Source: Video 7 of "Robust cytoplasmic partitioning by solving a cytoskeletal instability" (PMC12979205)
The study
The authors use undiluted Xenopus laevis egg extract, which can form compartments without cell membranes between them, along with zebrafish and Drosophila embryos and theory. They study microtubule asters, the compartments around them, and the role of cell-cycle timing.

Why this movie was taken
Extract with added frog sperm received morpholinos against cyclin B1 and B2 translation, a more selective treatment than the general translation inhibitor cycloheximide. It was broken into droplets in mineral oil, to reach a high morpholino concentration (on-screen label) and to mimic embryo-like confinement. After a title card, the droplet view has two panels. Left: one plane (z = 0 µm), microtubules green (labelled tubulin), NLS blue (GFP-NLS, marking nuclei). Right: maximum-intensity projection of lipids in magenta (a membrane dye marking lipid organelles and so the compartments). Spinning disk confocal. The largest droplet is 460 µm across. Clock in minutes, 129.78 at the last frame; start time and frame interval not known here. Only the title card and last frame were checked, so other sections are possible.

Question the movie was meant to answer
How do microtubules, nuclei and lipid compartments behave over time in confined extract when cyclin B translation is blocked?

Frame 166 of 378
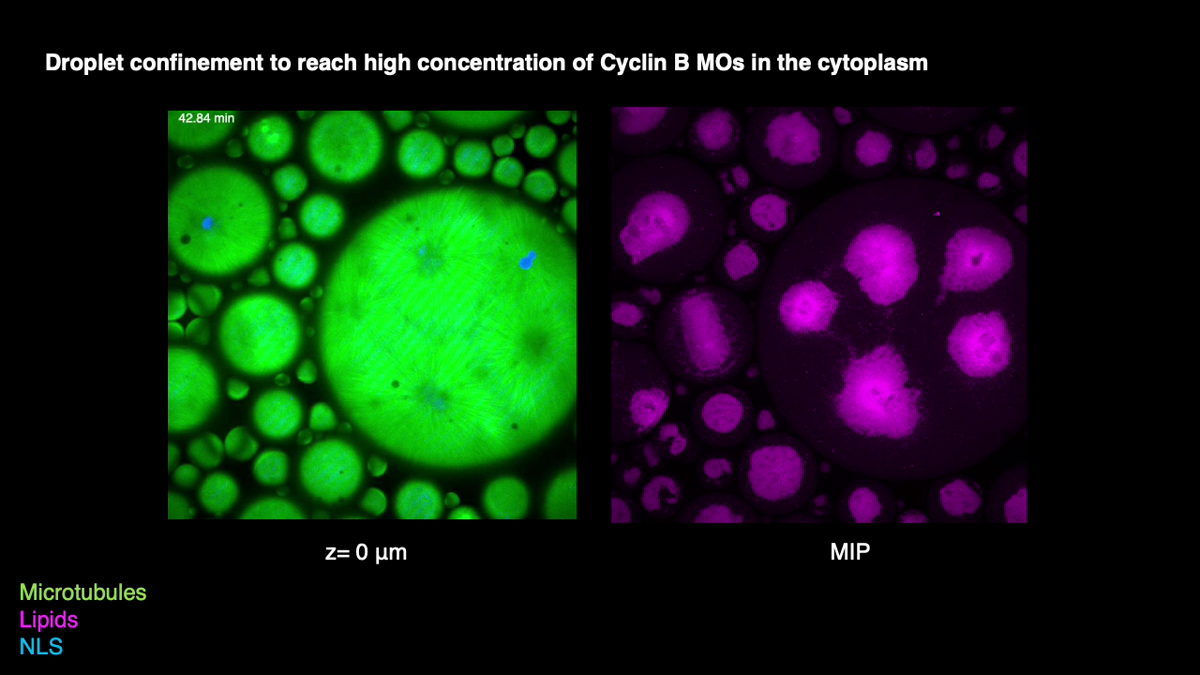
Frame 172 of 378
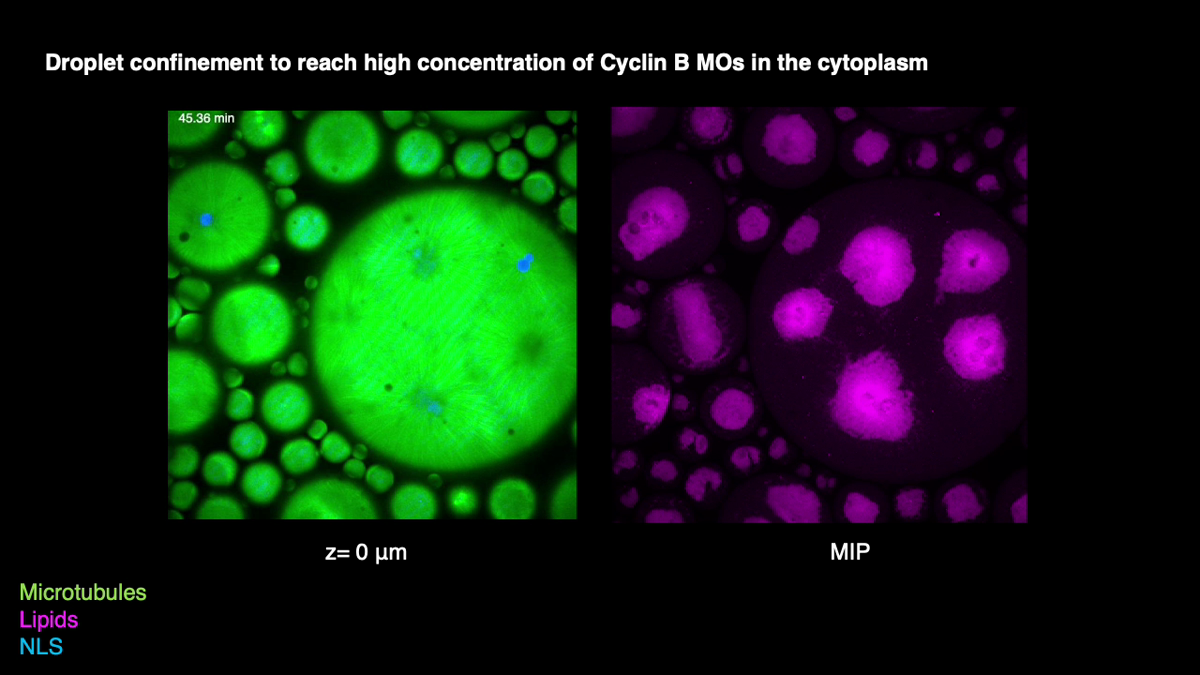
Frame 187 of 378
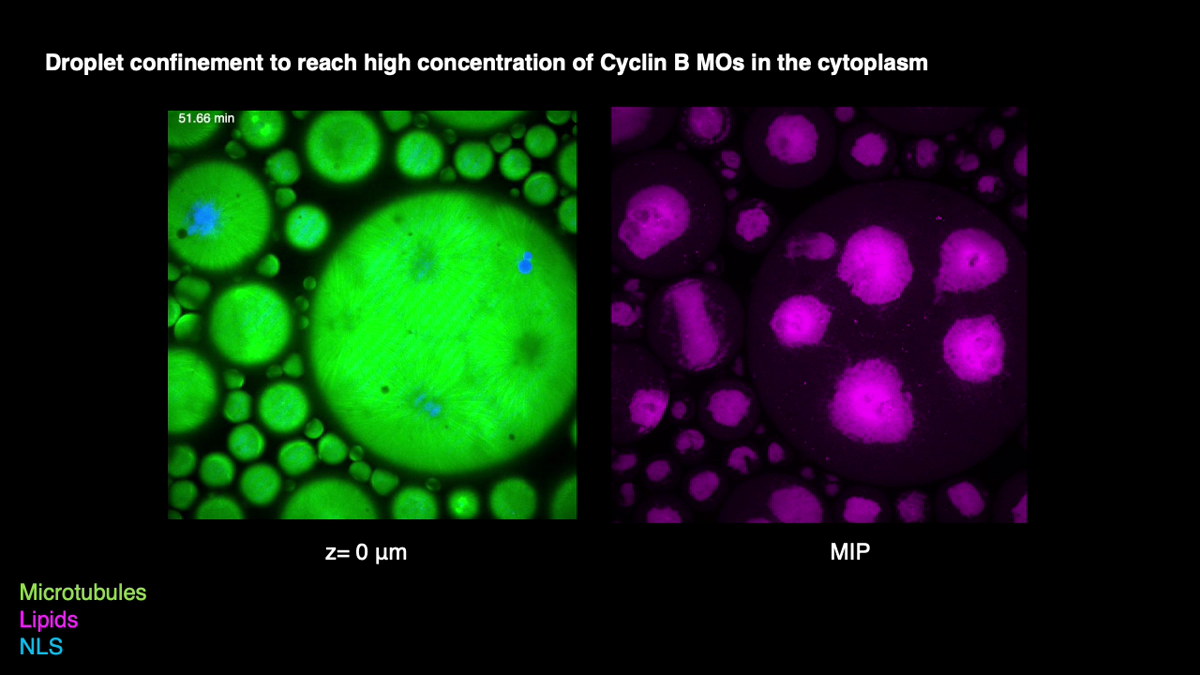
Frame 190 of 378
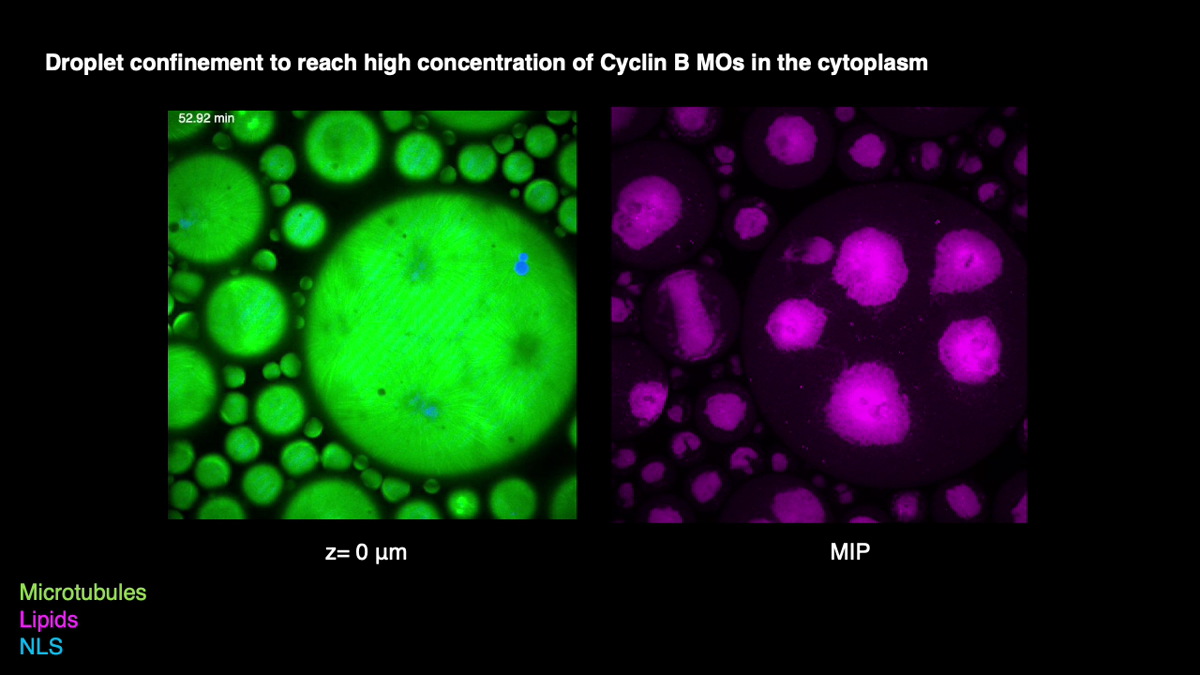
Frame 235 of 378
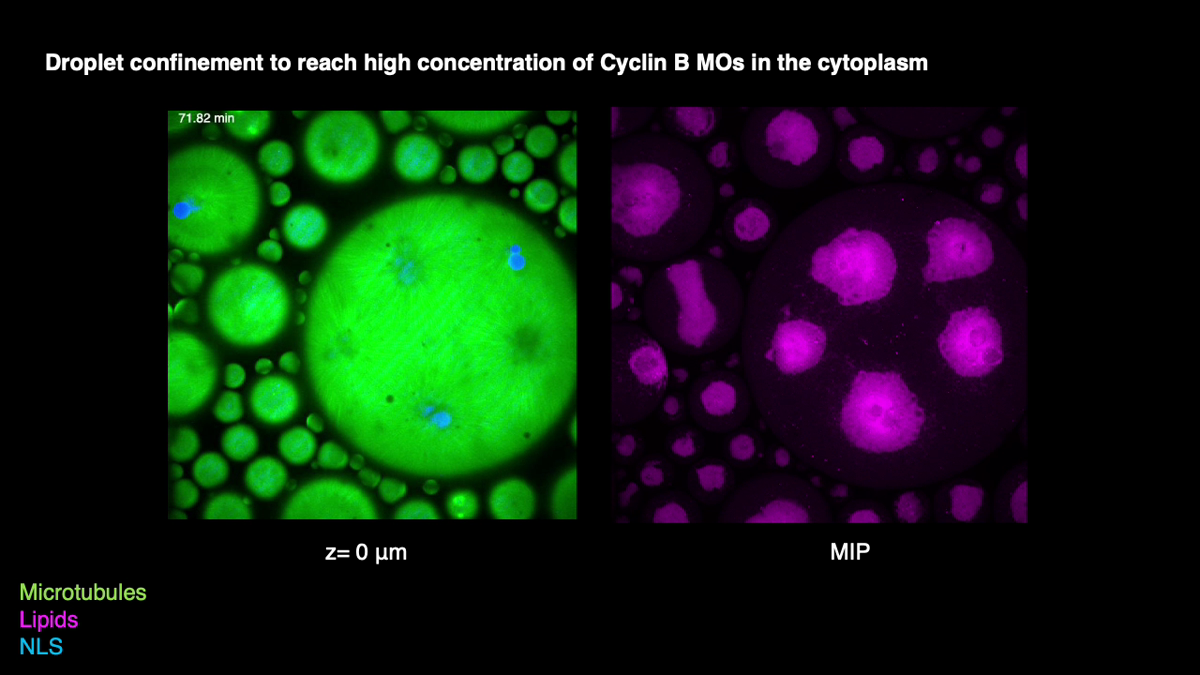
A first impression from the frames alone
After early fusion, the closest surviving domains move apart toward an even pentagon. The notes say the domains keep their spacing, but by-eye centroids in the lipid projection suggest that the closest neighbours separate slowly. Left-upper goes from roughly 140 to 200 µm, upper to upper-right from about 160 to 190 µm, and upper-right to right from about 130 to 160 µm between 43 and 130 min, while the already wide pairs hardly change. Most of the left-upper change comes after 72 min, once the newcomer's lipids are absorbed. If real, the net interaction changes sign: neighbours that were fusing in the first half hour later repel or centre themselves in their own territory. That would stabilize the partition without a mitotic reset, unlike a merely slowed coarsening. Possible causes are antiparallel overlap sliding, aster centring from the droplet edge, or stronger asters filling the gaps.

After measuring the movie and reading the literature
Surviving compartments drift apart after merging stops
In the one drop of arrested frog-egg cytoplasm filmed, the three closest of five neighbouring pairs of surviving compartments drift slowly apart in projection over about 90 minutes, although depth was not measured and the cause was not tested.

The test that would settle this, domain positions in depth over time, cannot be run on a projection, and there is only one drop. What can be said is narrower than the first reader's claim.

The drop starts with more domains, which merge in the first half hour and leave five. Tracking these, three of five neighbour pairs open between 43 and 130 min: left-upper 132 to 166 µm, upper to upper-right 140 to 174, upper-right to right 129 to 151. The two wide pairs end within 6 µm of their start. Distances become more alike (CV 13% to under 5%) and edge gaps widen. The reader's 200 µm for left-upper is too large, and over half its gain comes before 72 min.

Nuclei give an independent check. Left-upper and upper to upper-right open in all four nucleus pairings each. The other results are weaker: upper-right to right is flat for one nucleus and opens for the other, and upper-right to bottom opens in-plane to 279 µm by frame 235 and then depends on which nucleus is used.

Two other events contribute. A neighbouring droplet coalesces at frame 169 on the left-upper side, adding a 5 µm step, and its lipids later merge with the upper mask, adding about 7 µm to upper to upper-right. Tilt is not excluded: the stretch is along one axis, and left and right nuclei brighten late. Against tilt as the whole answer, the two confirmed pairs still open by 4 to 9 µm after left and upper brightness steadies, and a rigid 3D body fits poorly.

The interpretation is partly supported. Domains approach the centroids of their own territories until about 90 min, then stop; upper-right moves on to the wall and territory areas do not even out. This fits post-fusion relaxation with aster-aster separation, but no force was tested and a sign change is not shown. Unconfined arrested extract (Video 5) is mixed: four of six pairs end farther apart, two closer, amid fusions.

The source paper uses this drop for arrest and invasion, plots at most 25 min, and states n=1. The general behaviour is published: in interphase frog extract close aster centres move apart, far ones approach, and spacing becomes regular (PMC7759381); confined Drosophila asters reach steady spacing (PMC10911390). What is left as new is a slower, later version after coarsening in one arrested drop. Replicate drops imaged in depth, without coalescence and with dynein inhibited, would decide it.

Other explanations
1. Out-of-plane tilt or depth change (about 20% as the main cause, may contribute to all pairs). For: stretch is along one axis (1.19 against 1.03); left nuclei brighten 76 to 212 between frames 256 and 293 and the right nucleus appears only from frame 311, which could be movement into the plane or NLS import; Fig 4j shows asters at both z=0 and z=120 µm. Against: after frame 311, with left and upper brightness and edge sharpness roughly steady, left-upper still opens 5 to 8 µm and upper to upper-right 4 to 9; upper-right to bottom opens 266 to 279 with both nuclei visible in the plane and of steady edge sharpness, before it stalls for one nucleus; a rigid 3D fit leaves 4.0 µm rms (7.5 for 2D rigid), several times jitter, and needs depths of -105 to +146 µm, while Fig 4i draws a 120 µm chamber. Not excluded.
2. Coalescence flow (about 15% as main cause; contributes). For: step at frame 169. Against: left-upper already opened 126 to 131 µm before it and pairs keep opening an hour later.
3. Lipid shape change and label merging (about 5% as main cause; contributes to upper to upper-right). Against: edge gaps open and nuclei separate.
4. Drop flattening or swelling (about 3%). Against: radius changes about 1%, mean spacing 11%.
5. Clipping at the image edge: no tracked domain touched it.

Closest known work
PMC7759381 (opened), nearest: in interphase Xenopus egg extract, aster centres initially close move farther apart and those far apart move closer, becoming more regularly spaced, with organelles co-moving; dynein and actomyosin. Same: system, direction, distance dependence. Differs: artificial centres, thin open chamber, about 30 min, up to 7 µm/min. Left as new: slower (about 0.25-0.4 µm/min on average), after coarsening, in a drop, with cytochalasin B in the extract prep.
PMC10911390 (opened): Drosophila explant asters separate from each other and the boundary to a steady distance; short-range repulsion. Differs: species, tens of µm scale, no fused lipid compartments.
PMC12979205 (source, opened): coarsening and nuclear recentring after fusion; no late spacing.
PMC10627822 (not opened, listing): dynein-dependent aster spacing in C. elegans.

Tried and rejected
First circle fit drifted and clipped domains; refitted with radius 147-155 px. Rigid 3D fit did not reach jitter level. Blob-centroid NLS distances were replaced by single-nucleus tracks, which weakened upper-right to bottom as an in-plane proof; before about frame 250 the two nuclei of upper-right, and before about frame 214 those of upper, were tracked as one, so their early single-nucleus distances are not independent. Nuclei of left before about frame 235 and right before frame 311 were too faint. Sudden territory evening was not found. Literature searches for the Cheng and Ferrell, Sulerud, Gires and de-Carvalho papers did not return them.

